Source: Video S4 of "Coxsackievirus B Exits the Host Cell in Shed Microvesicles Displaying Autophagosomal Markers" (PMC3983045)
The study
The authors built a recombinant CVB3 that carries the gene for "fluorescent timer" protein (Timer-CVB3) and used it to follow infection over time in HeLa cells, neural progenitor and stem cells (NPSCs) and C2C12 myoblasts.

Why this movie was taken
It is a higher-magnification view of one boxed area (region 3) of a larger time-lapse, Video S1. NPSCs (apparently mouse) were differentiated for 5 days, then infected with Timer-CVB3 (moi 0.1) and filmed live. Grey is Hoffman modulation contrast; green is recently made timer protein, red is matured timer protein, and yellow is both together. Timer protein is made with the viral polyprotein and cut from it, so it marks viral protein expression. Single panel, 36 frames. The caption gives a span of 6 hours; the text gives one image every 15 min for 7 hours, the methods every 10 min, so the interval is unsure. Focus was adjusted occasionally. No clock or scale bar is visible in the frames supplied.

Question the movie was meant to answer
How do the timer signal, its location and the appearance of the infected cells and their surroundings behave over time in this region?

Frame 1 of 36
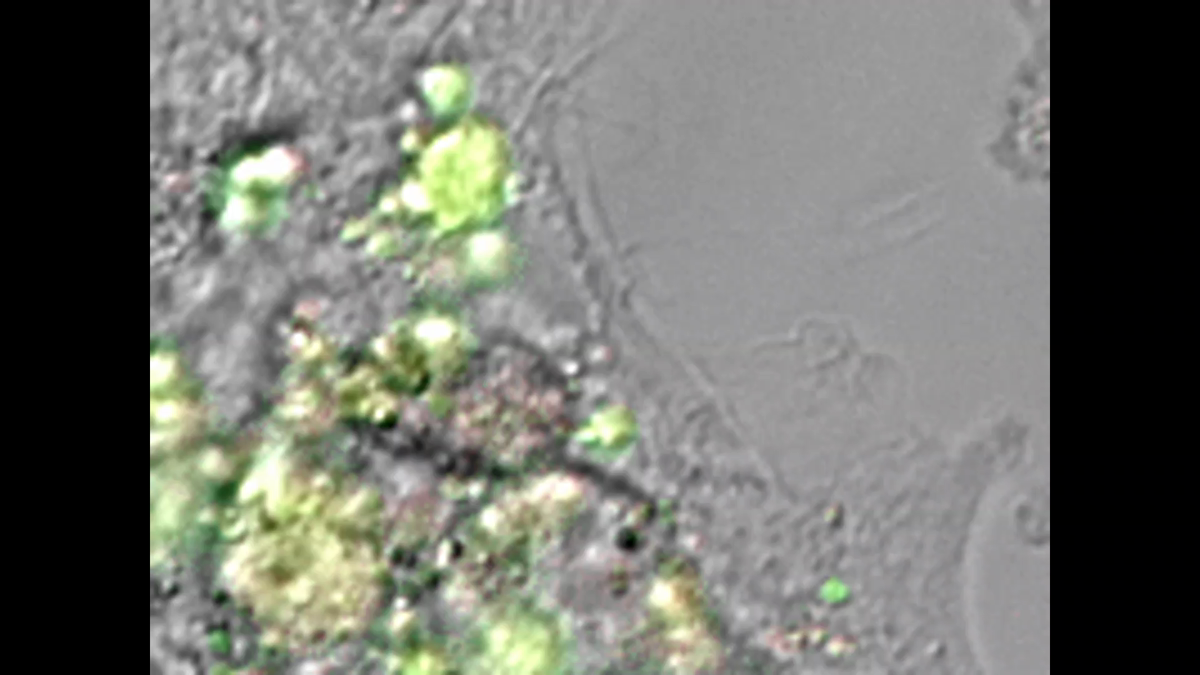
Differentiated neural progenitor cells are being watched as coxsackievirus B3 takes over their protein synthesis. In other work, CVB3 enters through the receptor CAR, and its positive-strand RNA is translated directly into one polyprotein that viral proteases cut apart. Here that cutting also frees the timer protein, which changes its fluorescence over hours as it matures. Signal therefore reports viral translation, and the balance of new to matured protein gives its rough age. It does not mark virions themselves. The experiment asks where this protein goes as host cells fail, and whether neighbours become involved.

Infection is already well advanced. Several rounded, granular bodies, probably infected cells that have lost their spread shape, hold new and matured timer together, so viral protein has been building up for hours. Smaller timer-positive globules crowd around them; these could be blebs still attached, released vesicles or fragments of dying cells, and one frame cannot separate these. Beside them, flat cells still hold a thin, spread margin with fine processes against the cell-free substrate and show little signal, so they are uninfected or too early to detect. One isolated globule, rich in recently made timer, lies on or within this flat region, apart from the large bodies.

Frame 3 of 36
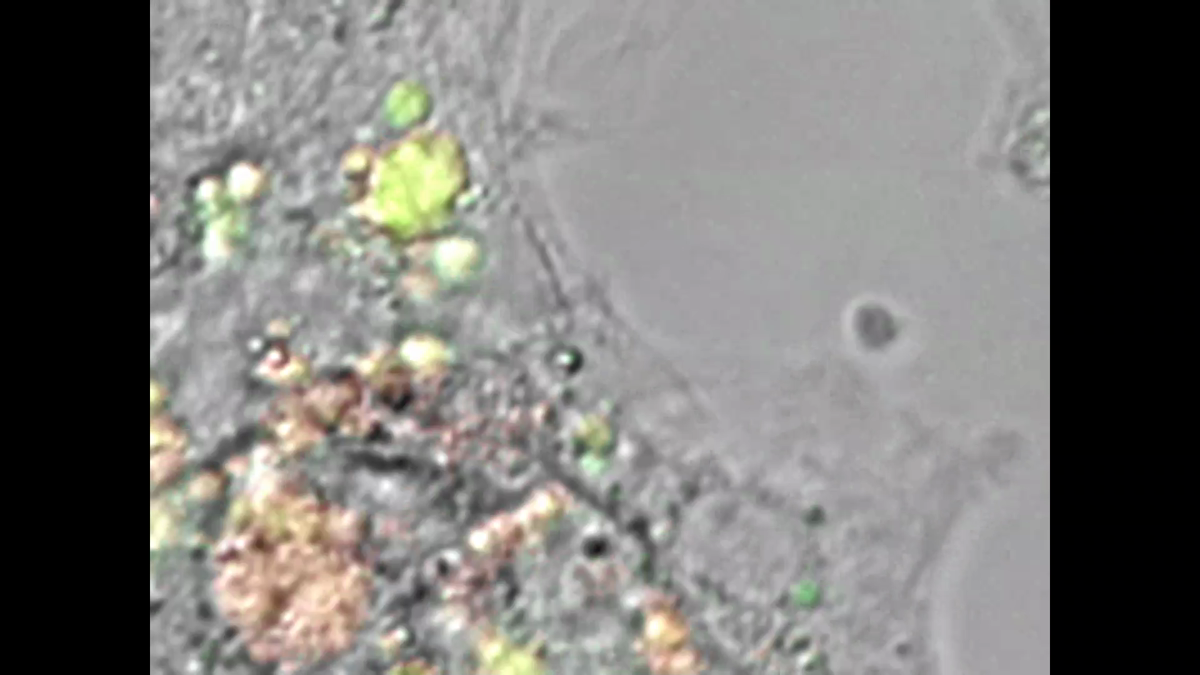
The infected cells are no longer at one stage. The large granular body deep in the cluster and the globules beside it now hold mostly matured timer, while the rounded body nearer the free margin keeps a strong mix of new and matured protein. The first group has probably slowed or stopped viral translation, perhaps as its cells die, so its recent timer is not being replaced. Most of the shift came in the first step, which is fast for maturation over hours. Protein leakage, bleaching or the sharper focus, which also removed much of the hazy new-timer signal, could account for part of it.

The flat cells remain active: their thin margin reshapes, and beside the rounded body it draws back from the open substrate. That body and its satellite globules shift with it, so they are probably attached to these cells or carried on them. The isolated globule also moves with its flat cell, which still shows no general rise in timer, so there is no sign yet of its infection.

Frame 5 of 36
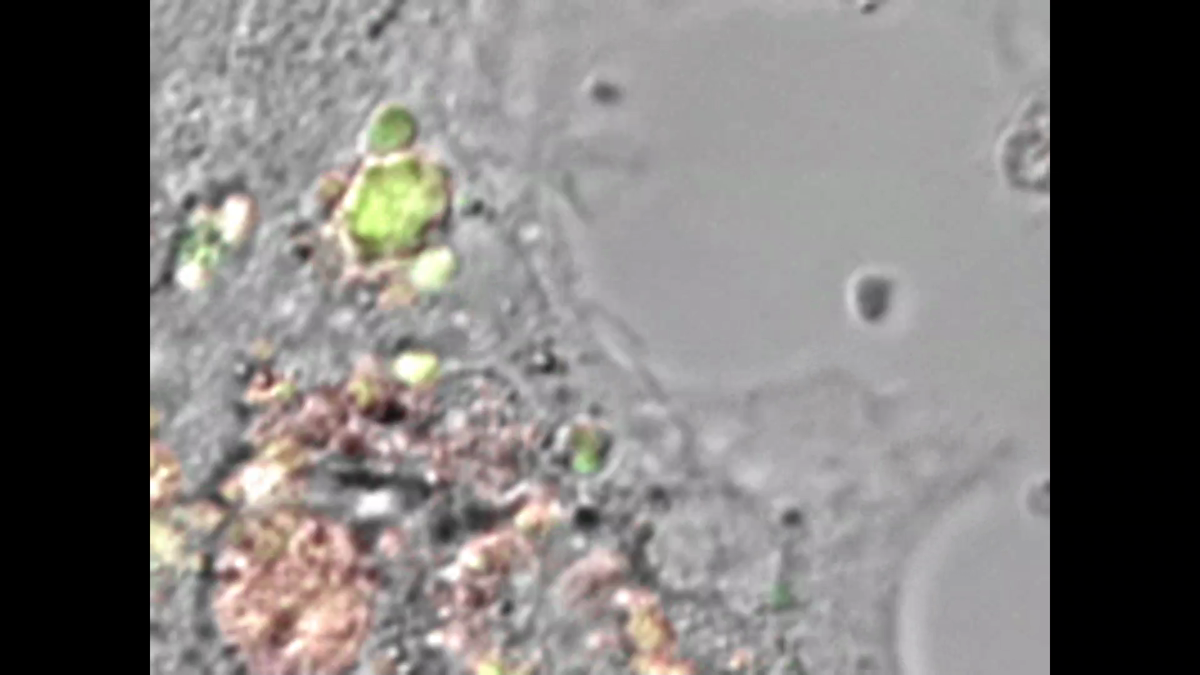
The two groups of infected cells keep diverging. The large granular body deep in the cluster loses most of the mixed signal it still had on one side and is now nearly all matured timer, a gradual change that fits translation having slowed or stopped there, although timer-bearing cells elsewhere in the wider view shift the same way. The rounded body near the free margin does not follow: its core keeps recent timer, with older protein mainly in granules around its edge. Its recent signal does not rise, so the frames show retained or slowly replaced protein; continued translation is only possible. The globule beside it stays close as both move, so the two are probably tethered or carried by the same flat cell; no release is visible.

The flat cells still remodel their edges. A thin, ruffled tongue of one cell separates the open gap beside the rounded body from a smaller bay further along the margin. The tongue holds its outer edge while its side facing the small bay draws in, so it is narrowing. Its isolated globule dims, by focus, bleaching or protein loss, and no timer spreads through that cell.

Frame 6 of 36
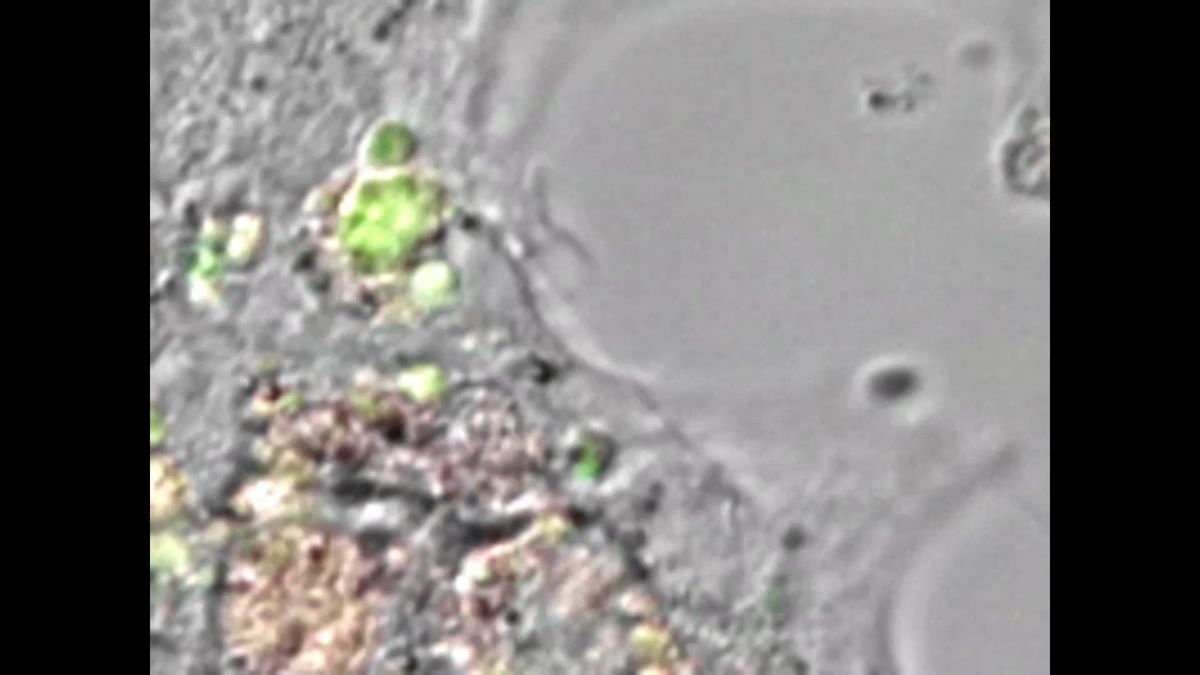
The rounded infected cell near the margin keeps its strong pool of recent timer, so viral translation probably continues there or stopped only recently. Its core and the neighbouring globules look richer in new protein, but the large granular body deep in the cluster also shifts back from nearly pure matured signal toward a mix. Restarted translation in all of them at once is unlikely, so focus or channel balance probably contributes, and my earlier reading of a complete stop in the deep body was too firm. The rounded body and its globules still move together, with no clear release.

The flat cells keep remodelling. The margin beside the rounded body draws in, leaving fine processes, probably retraction fibres, on the open substrate, and the ruffled lamella seen before has flattened or withdrawn. Their isolated globule fades further without timer spreading through the cytoplasm, so new infection there is still unsupported.

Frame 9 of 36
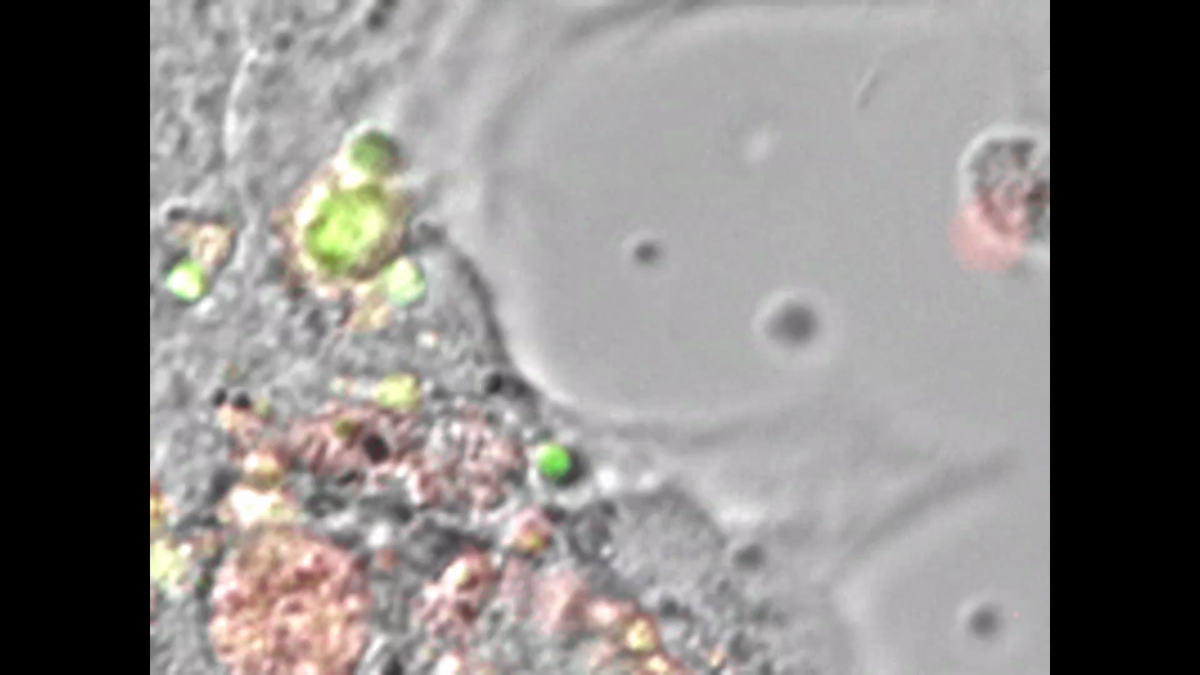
The flat cells keep pulling back from the open substrate: their margin beside the rounded infected body tightens into a smooth, concave arc, and the fine processes seen there are gone. The rounded body and its satellite globules move inward with it, about twice as far as the deep body over these steps, supporting attachment or carriage by these cells. Its core keeps abundant new timer beneath a rim of older protein, so its cell may still be translating viral RNA.

The deep body returns to mostly matured timer as its outline sharpens, so its earlier mix was probably focus, and translation there has likely slowed. A globule between the cluster and the flat cells simultaneously becomes compact and bright in new timer; the fading I read in globules here may likewise have been focus. It remains discrete, with no timer spreading into adjacent cytoplasm.

Across the gap, an object with only matured-type signal enters at the far edge and then overlaps a loose granular body, probably a detached dead cell. Similar objects already float across the wider culture, so this one is probably drifting too. The overlap does not show that the granular body contains timer, and such objects could be autofluorescent debris.

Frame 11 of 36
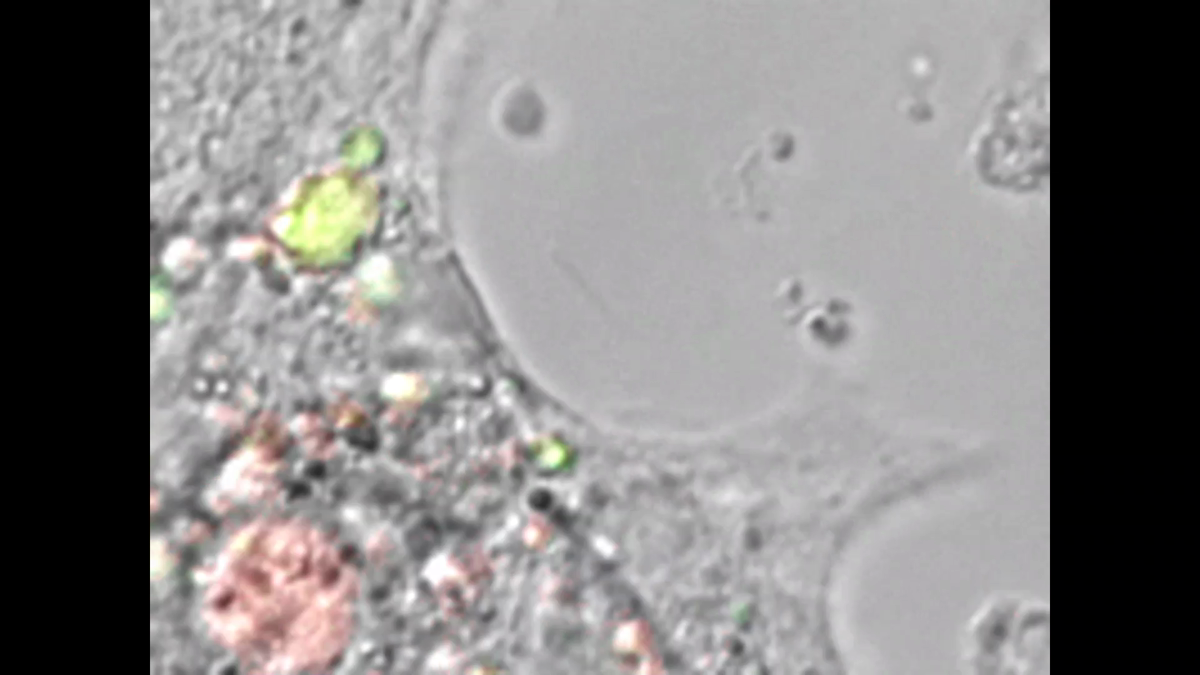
The infected cells keep their separate timer ages, with little sign of new viral spread. The rounded body near the margin loses the visible distinction between a recent core and an older rim, but its overall balance of new and matured timer is unchanged. Matured signal drops in one step in timer-bearing cells across the wider view, so focus or exposure probably removed the rim and broke up the diffuse matured patches around the deep body. Maturation cannot lower matured signal, so this step says little about synthesis. The globule beside the flat cells shows some matured signal at its centre, too small a change to date its protein. The deep body itself remains mostly matured timer.

The flat cells draw further back from the open substrate, and the rounded body and its nearest globules travel with them, still close together. Their cytoplasm shows no general timer signal.

The object with matured-type signal across the gap separates from the granular body and is then gone, while that body stays. It was therefore drifting free and shows no release from these cells.

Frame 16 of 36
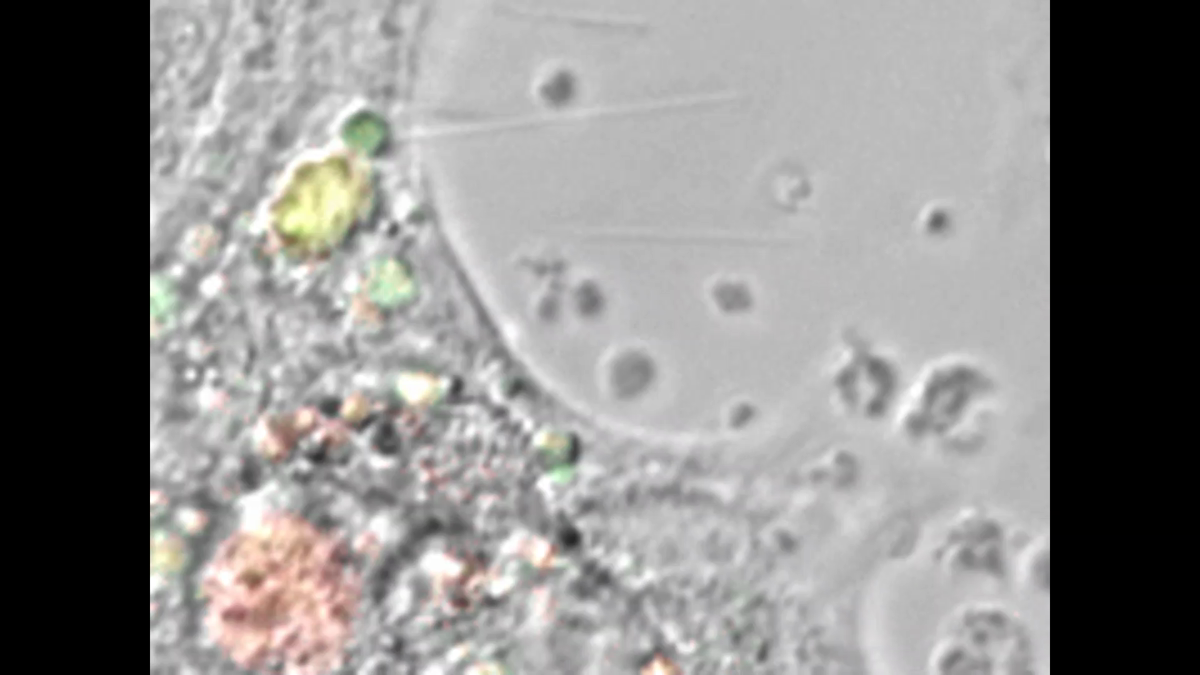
The rounded infected cell near the margin is probably making less new viral protein. Its core shifts gradually from mostly new timer toward an even mix with matured protein, mainly through the middle of this interval. It stays that way in the last frame even though most other structures, including the deep body, swing back toward new timer together, probably through channel balance or focus. The shift comes from fading recent timer, while its matured signal stays level, so bleaching could add to slowed synthesis. The body shrinks little and keeps its adjoining globule, so there is still no clear lysis or release.

Above the deep body, diffuse matured signal gathers into a compact globule that shifts slightly toward the margin. It could be a vesicle, bleb or cell fragment, though focus may sharpen it. Matured-timer specks in the nearby granular cytoplasm, present since the start, fluctuate and fade, so they do not establish new infection or uptake.

The flat cells' edge has nearly stopped retreating. Thin, straight filaments lie across the open substrate in changing positions, one ending beside the globule for a few frames; they are probably drifting fibres rather than filopodia. More timer-negative debris drifts over the open substrate, so its origin in infected cells is unproven.

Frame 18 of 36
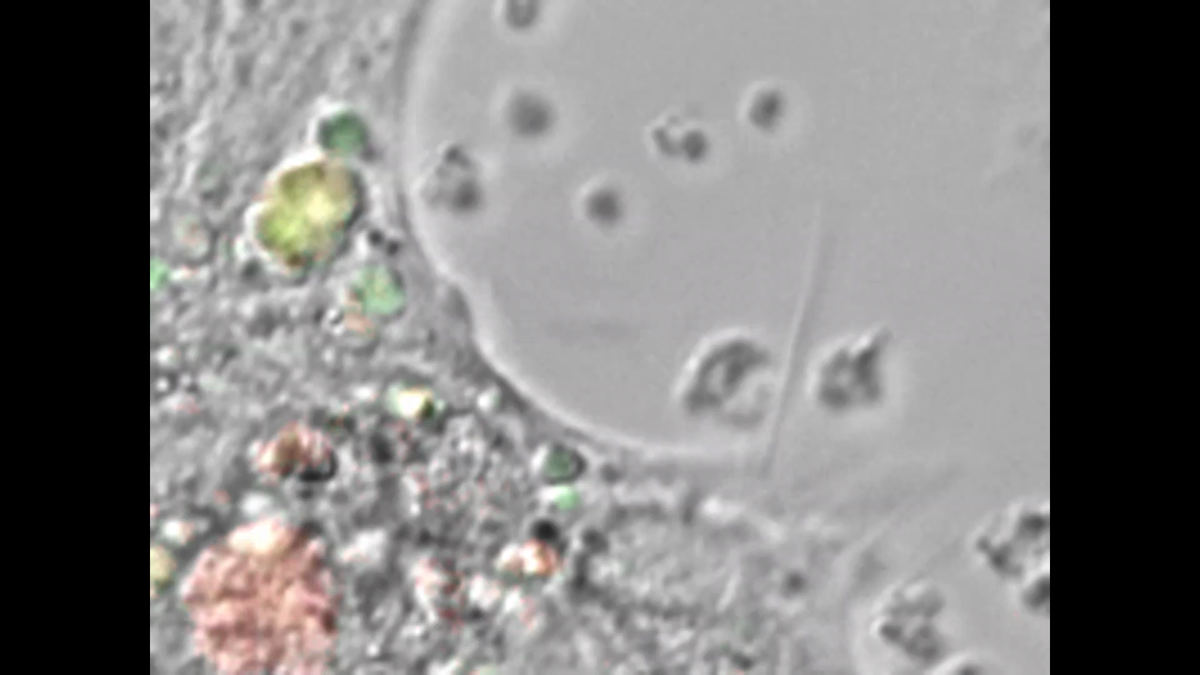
The infected cells hold their states, with viral protein retained rather than visibly released. The rounded body near the margin remains an even mix of new and matured timer, and the deep body remains mostly matured, consistent with slowed translation in both. The rounded body looks smoother and more lobed in the last frame, which could be early blebbing or just focus, and its adjoining globule stays against it.

Around the deep body, scattered matured-timer spots look more like compact clumps, perhaps vesicles or fragments gathered by the cells beneath. A globule at the flat cells' lower margin loses its matured signal over both steps. Maturation cannot do that, so focus, channel offset or protein loss is likelier.

The flat cells draw back slightly along their upper edge, and the rounded body shifts with them. A small kink in that edge may be a local protrusion. The straight filament beside the globule is gone, while others lie loose over the substrate elsewhere, as expected of drifting fibres.

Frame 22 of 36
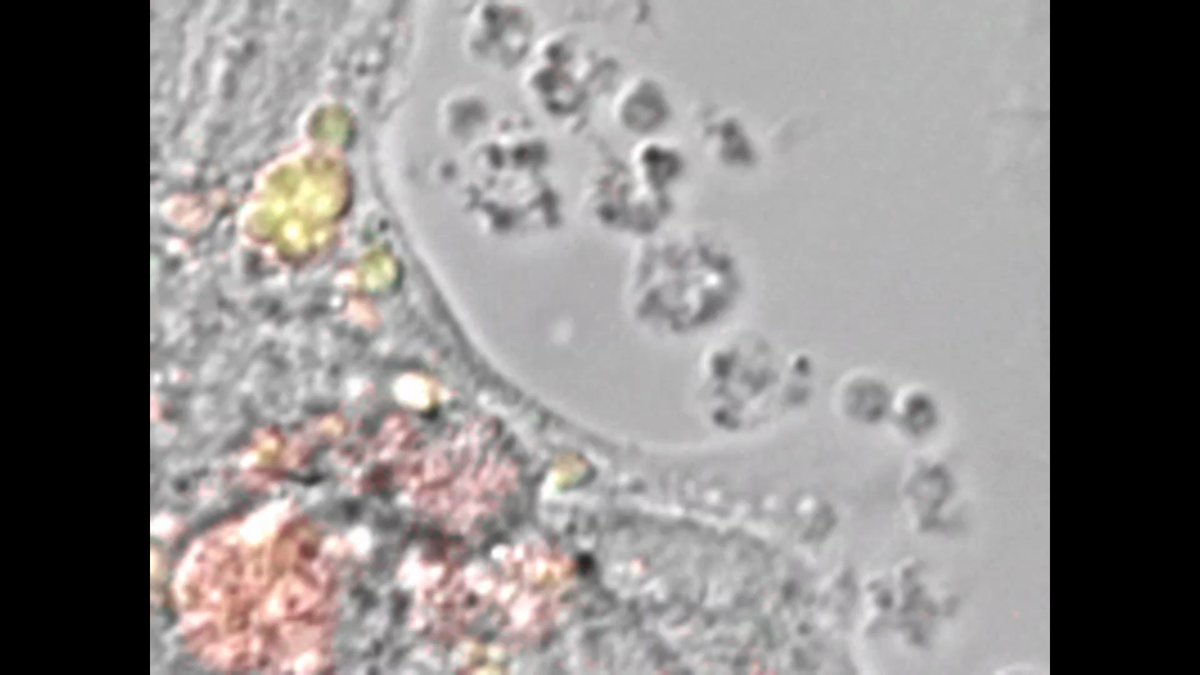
The infected cells show older viral protein more strongly, but not in a new place. A broad patch of granular cytoplasm between the deep body and the flat cells' margin carries matured timer with almost no recent protein. Its granules have held matured timer since the first frame, when some recent protein was mixed in, so it is probably an early-infected cell whose synthesis has slowed; material collected from dying neighbours is also possible. The patch brightens, weakens, then strengthens in the last step, when timer-bearing cells across the wider view also shift toward matured timer, so these swings are largely channel balance or focus.

The rounded body keeps its even mix but looks more clearly lobed, which supports blebbing or fragmentation more than before; its upper globule stays attached. At the lower margin, a globule and a neighbouring spot of recent timer overlap, separate and overlap again, so they probably do not fuse.

The flat cells' upper edge retreats only slightly further and its kink smooths away, so any protrusion was brief. More granular debris gathers over the open substrate, probably from dead cells, but it carries no visible timer.

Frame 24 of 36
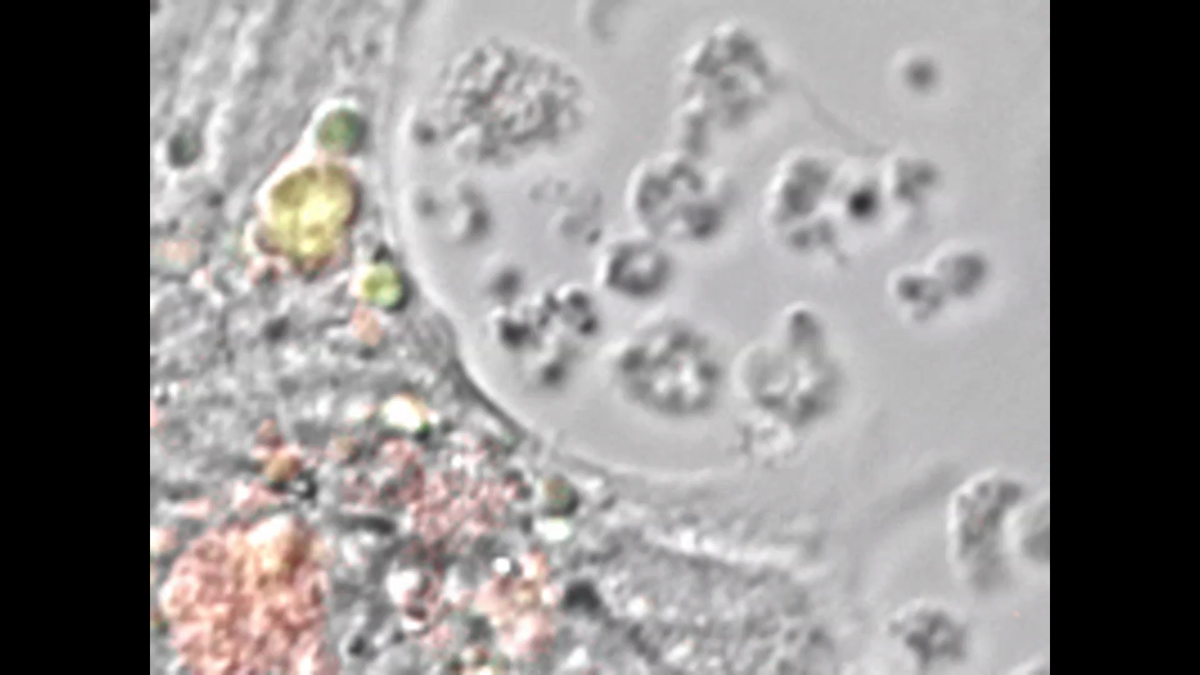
The infected cells still hold their older viral protein. The granular patch beside the deep body keeps matured timer through both steps with little recent protein appearing, as expected of an older infection whose synthesis has slowed, though collected material remains possible. Its weakening in the last step is within earlier fluctuations.

The rounded body keeps its mixed timer, but its small lobes give way to broader, smoother compartments. Swelling or merging blebs could do this, as could focus; it has not visibly lysed. Its attached globule looks relatively richer in recent timer, because its matured signal dips while its recent signal stays level; focus or channel balance probably explains this, since its neighbour shifts similarly.

At the lower margin, the compact body dims over both steps and again sits beside a separate bright spot, so the two are distinct or a displaced image of one globule. Protein loss or focus could explain the dimming.

The flat cells' edge largely stops retreating and develops a local fold, perhaps from uneven tension. Timer-negative debris continues to drift and collect nearby.

